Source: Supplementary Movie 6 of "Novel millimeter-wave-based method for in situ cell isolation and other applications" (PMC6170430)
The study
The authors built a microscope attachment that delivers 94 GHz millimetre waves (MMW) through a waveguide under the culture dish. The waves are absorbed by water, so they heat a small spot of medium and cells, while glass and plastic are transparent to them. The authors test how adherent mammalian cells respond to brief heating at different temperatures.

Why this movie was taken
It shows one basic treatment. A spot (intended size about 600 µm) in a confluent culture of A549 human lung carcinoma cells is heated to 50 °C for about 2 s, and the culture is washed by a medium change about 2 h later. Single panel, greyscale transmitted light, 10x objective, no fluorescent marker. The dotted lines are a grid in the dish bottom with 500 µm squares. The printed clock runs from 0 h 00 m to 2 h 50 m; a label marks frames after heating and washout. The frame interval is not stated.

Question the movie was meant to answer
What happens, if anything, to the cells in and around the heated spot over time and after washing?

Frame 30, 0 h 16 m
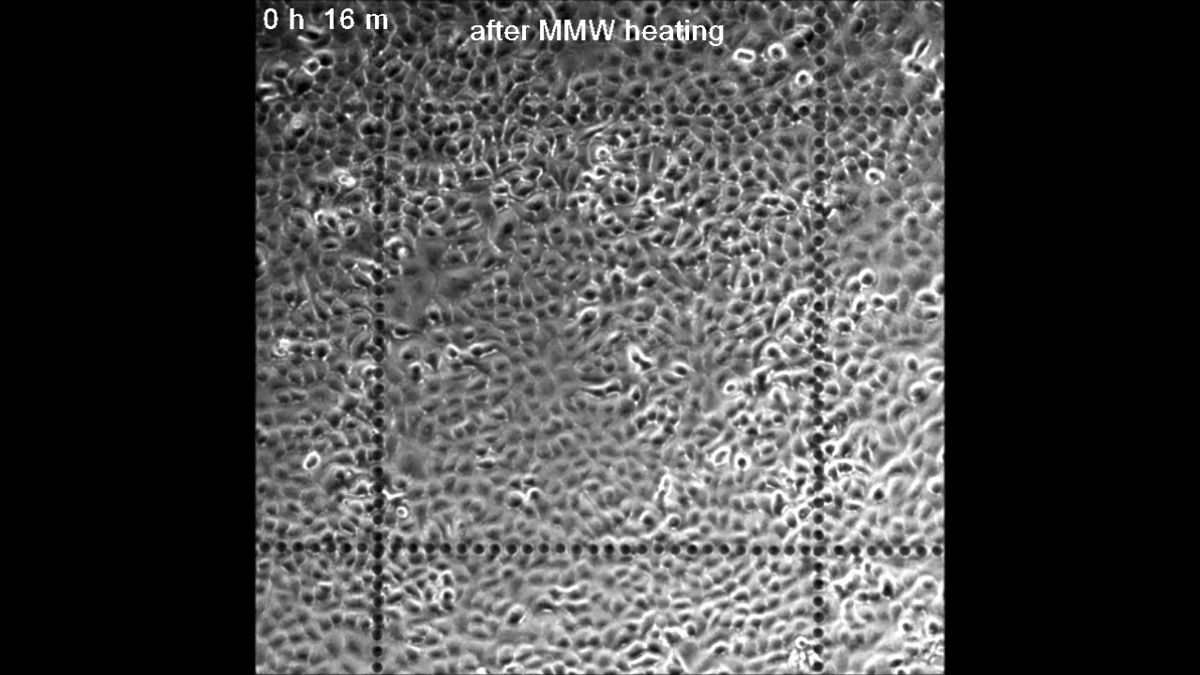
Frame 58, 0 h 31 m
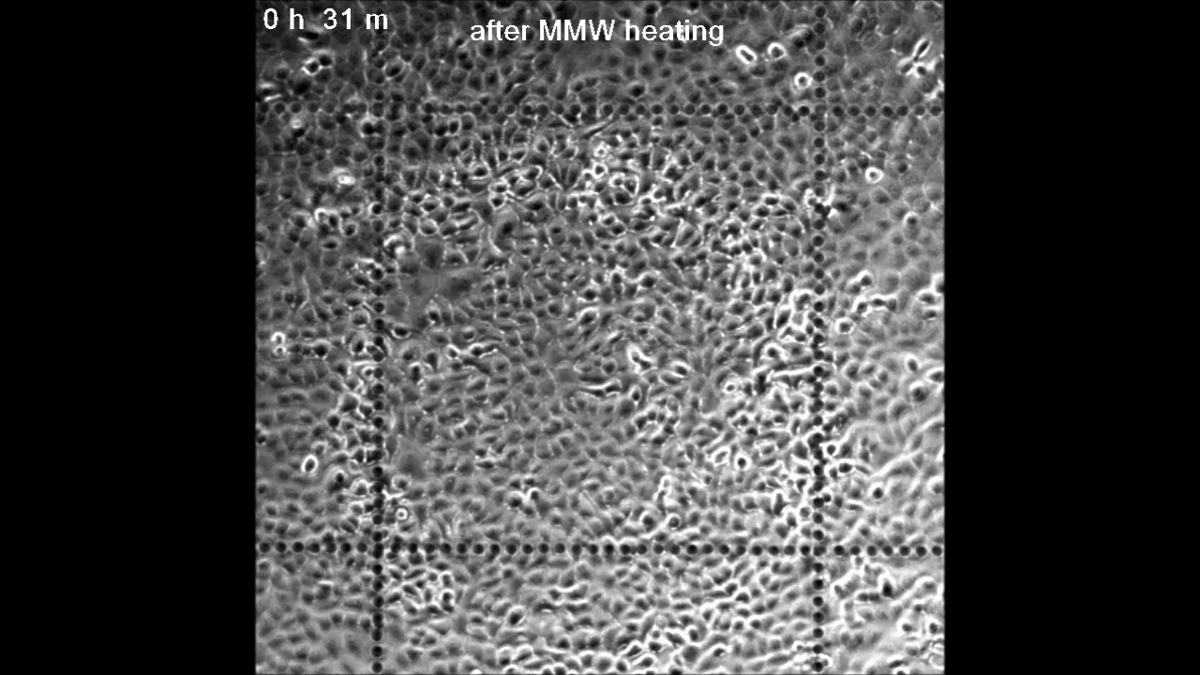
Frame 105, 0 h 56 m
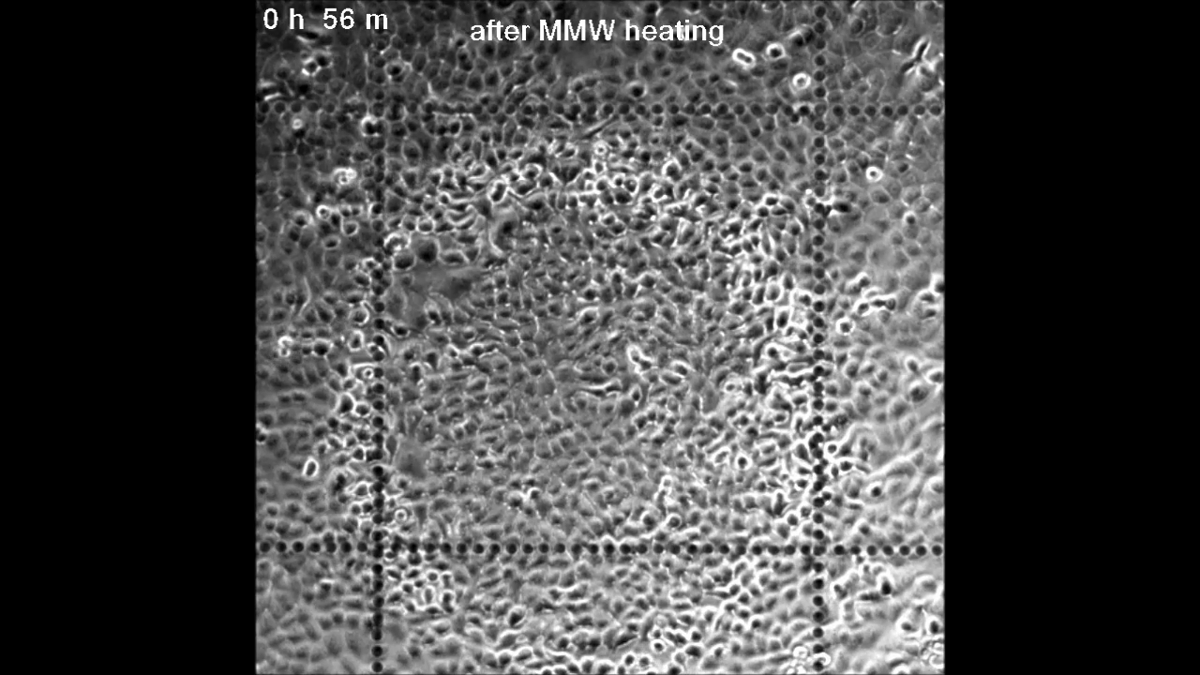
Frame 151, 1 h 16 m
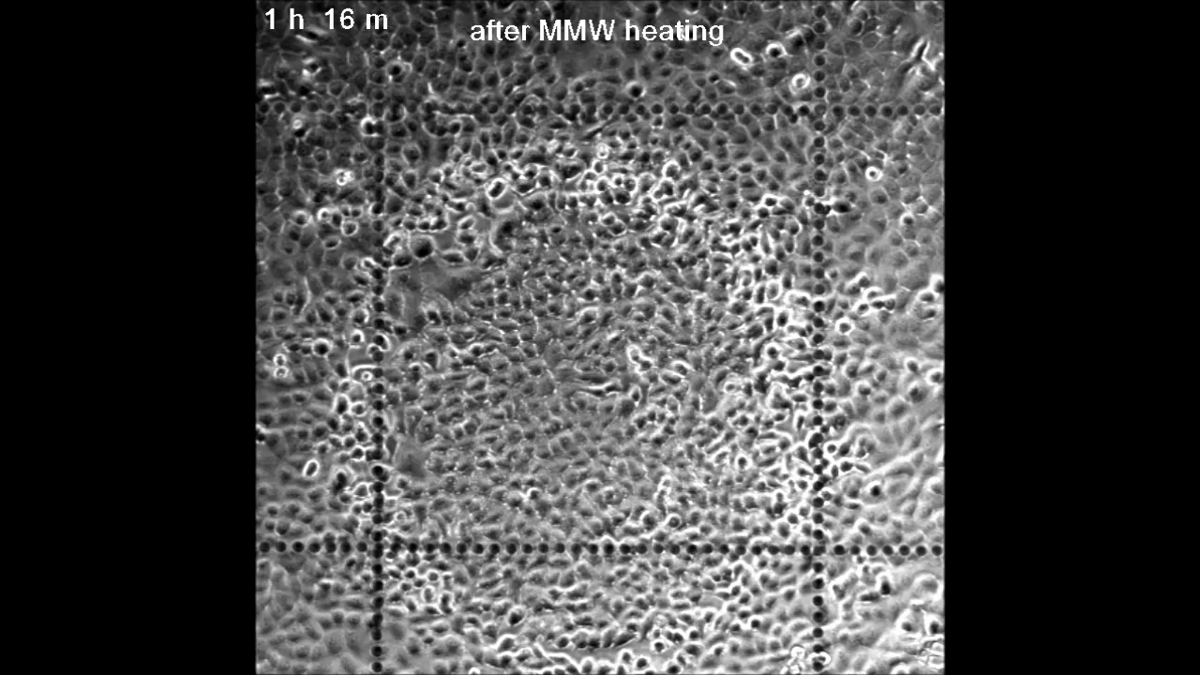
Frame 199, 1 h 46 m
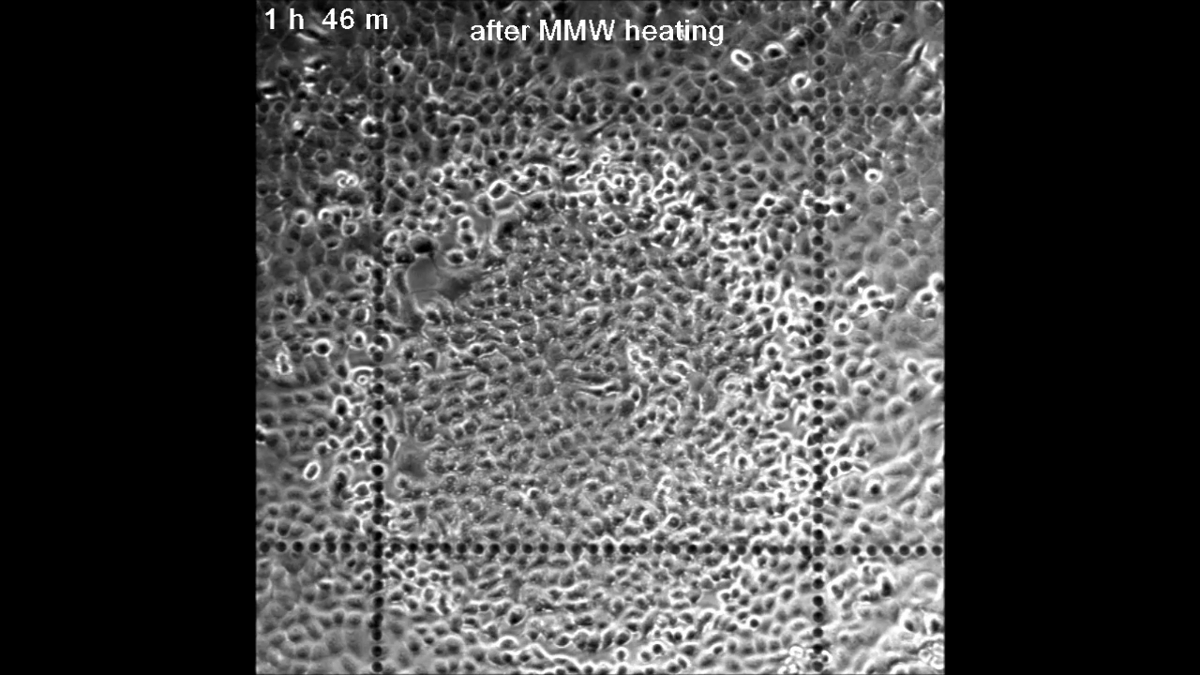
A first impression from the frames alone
Morphology and grip are uncoupled: spread interior cells wash away while some compact, rounded ring cells stay. Seen: interior cells keep their packing and spread outlines until 2 h 34 m, while ring cells round up. At 2 h 40 m every interior cell is gone, yet compact, strongly rimmed cells remain along the new edge, including a cluster on the upper right arc. Cell shape therefore predicts wash resistance poorly here, and partly in reverse. Inference: the hottest cells lost both contractility and adhesion and simply kept their shape, whereas milder-heated cells could still contract and kept some working adhesions. Caveat: the retained upper right cluster was already a raised clump at 0 h 00 m, so part of its compact look predates heating.

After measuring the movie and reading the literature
Heated centre stays flat but washes away
In one movie of lung cancer cells given a two-second heat pulse, the centre of the heated patch stayed flat and almost unchanging for over two hours while the cells around it rounded up, yet all of roughly 320 centre cells were gone after the wash; in the surrounding ring, rounded cells were still the more likely to be washed off.

What cannot be tested comes first: this movie has no temperature map, viability dye, adhesion marker or graded flow, so the proposed causes (lost contractility, failed adhesions) are inference. The pattern itself is measured in one A549 spot.

The spot responded in two concentric zones. In the central disc cells kept their outlines from 0h11 to the wash. Between 1h01 and 2h34 image patterns correlate at 0.95 in the core, 0.43-0.51 near the future wash edge and 0.75 in untreated cells farther out; before heating every zone was near 0.98. The static disc is about 428 µm across inside a 576 µm gap, its border a median 68 µm inside the wash edge. It was not wholly unchanged: contrast and granules rose in the first hour. Around it cells rounded progressively: by 2h34, 83 of 261 nuclei in the outer 60 µm of the gap were round, against 19 of 320 in the core.

The medium change removed all 320 core nuclei, 301 of them non-round. Here flat shape was no sign of firm attachment, and that half of the finding holds. The claim of reversal must be narrowed. Within 40 µm of the wash edge, 69 of 97 rounded cells were removed against 119 of 243 non-round ones (odds ratio 2.6; clustering makes significance optimistic). In the ring rounding still goes with loss. Some compact cells stayed: 12 of 17 nearest the edge match afterwards, though only 7 still score as round, and the upper-right clump was partly raised before heating.

The likeliest account is a heat gradient, with a hotter core arrested in shape and a cooler ring still able to round. The paper supports the gradient and reports two damage zones at a 60 °C spot; at 70 °C flat cells do not wash away. Overheating toward 60 °C, or peeling of the core as a sheet, would look the same. Evidence against generality: U2OS cells round across a whole 50 °C field, and the Movie 8 U2OS centre is not static and rounds.

The full sequence repeats in none of two other cell movies, neither of which spans the wash. Both spots in Supplementary Fig. 2 resemble it by eye. The authors' Fig. 4 pictures the pattern, while the text read says that heated cells round and detach. Eight searches found no comparable map. This is a modest refinement of known dose-dependent heat injury, to be settled by temperature, dye and graded flow on one spot.

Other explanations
(1) Core simply killed by overheating toward 60 °C, membrane ruptured: one specific form of the best explanation, about 45%. FOR: static, later granular texture; paper's dead centre at 60 °C. AGAINST: nominal 50 °C; in Fig. 8 the 60 °C circle is roughly half the 50 °C diameter by eye, while the static disc is 0.74 of the gap (428/576 um). Not separable without a dye.
(2) Crowding: core cells had no free edge to retract from, about 15%. FOR: confluent A549, cracks open in the ring. AGAINST: U2OS field at 50 °C rounds throughout; the core pattern changes less than that of untreated confluent cells.
(3) Sheet peeling: core left as a sheet undercut from its loosened rim, about 30% as a contributor. FOR: clean smooth edge, no isolated survivors. AGAINST: nothing measured. Loss of grip is therefore not shown cell by cell.
(4) Retained compact cells are pre-existing raised cells or cells that contracted after their neighbours left. FOR: clump predates heating; only 7/17 still scored round in place. AGAINST: 12/17 match by image, so several were compact before the wash. Likely explains part of them.
(5) Imaging artefact. FOR: contrast jumps over the whole field, far cells included, at the heating step and falls after washing. AGAINST: cannot make a concentric static disc; pre-heat correlation is uniform. Under 3% for the disc, but it limits any before/after-wash comparison of roundness.

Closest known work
Nearest and the only paper opened: PMC6170430 (source). Same: concentric damage at 60 °C, flat shape kept at 70 °C, the ring and total wash-off pictured in Fig. 4. Different: at 60 °C it reports dyes, not shape or grip; at 70 °C flat cells stay attached. What is left as new is only the reading of its Fig. 4/Movie 6: a measured static disc inside the rounding ring, with both zones washed away. Not opened, abstract opening seen in search only: PMC7023522 (light-heated gold-collagen gel releases cells because the scaffold melts; here cells, not scaffold, are thought to fail), PMC6529501 (actin disruption lowers traction and affects trypsin detachment; no heat), PMC9106588 (mitotic rounding with focal-adhesion disassembly; no heat). Eight title/abstract searches returned no map of shape against wash resistance across a heat gradient. That strongly heated cells keep their shape is general knowledge from memory, untested here.

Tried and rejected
First gap mask leaked into smooth cells at upper left and was rebuilt; all radial numbers come from the rebuilt mask except the contrast SDs. Bright-rim area alone does not isolate round cells, since raised cells predate heating (up to 9-10% in pre-heat bins); replaced by a closed-ring detector and per-nucleus classes, which were checked only by overlay, not against hand counts. Movie 8 contrast by radius gave no clear centre-to-ring step and its centre is not static: a negative result for repetition, leaving that pattern by eye only. Correlation on bare plastic after the wash was ignored. Recovery of blebbing cells in Movie 8 and respreading of edge cells in Movie 7 could not be followed cell by cell. Movies 1-5 show suspensions or wax films and were not opened.

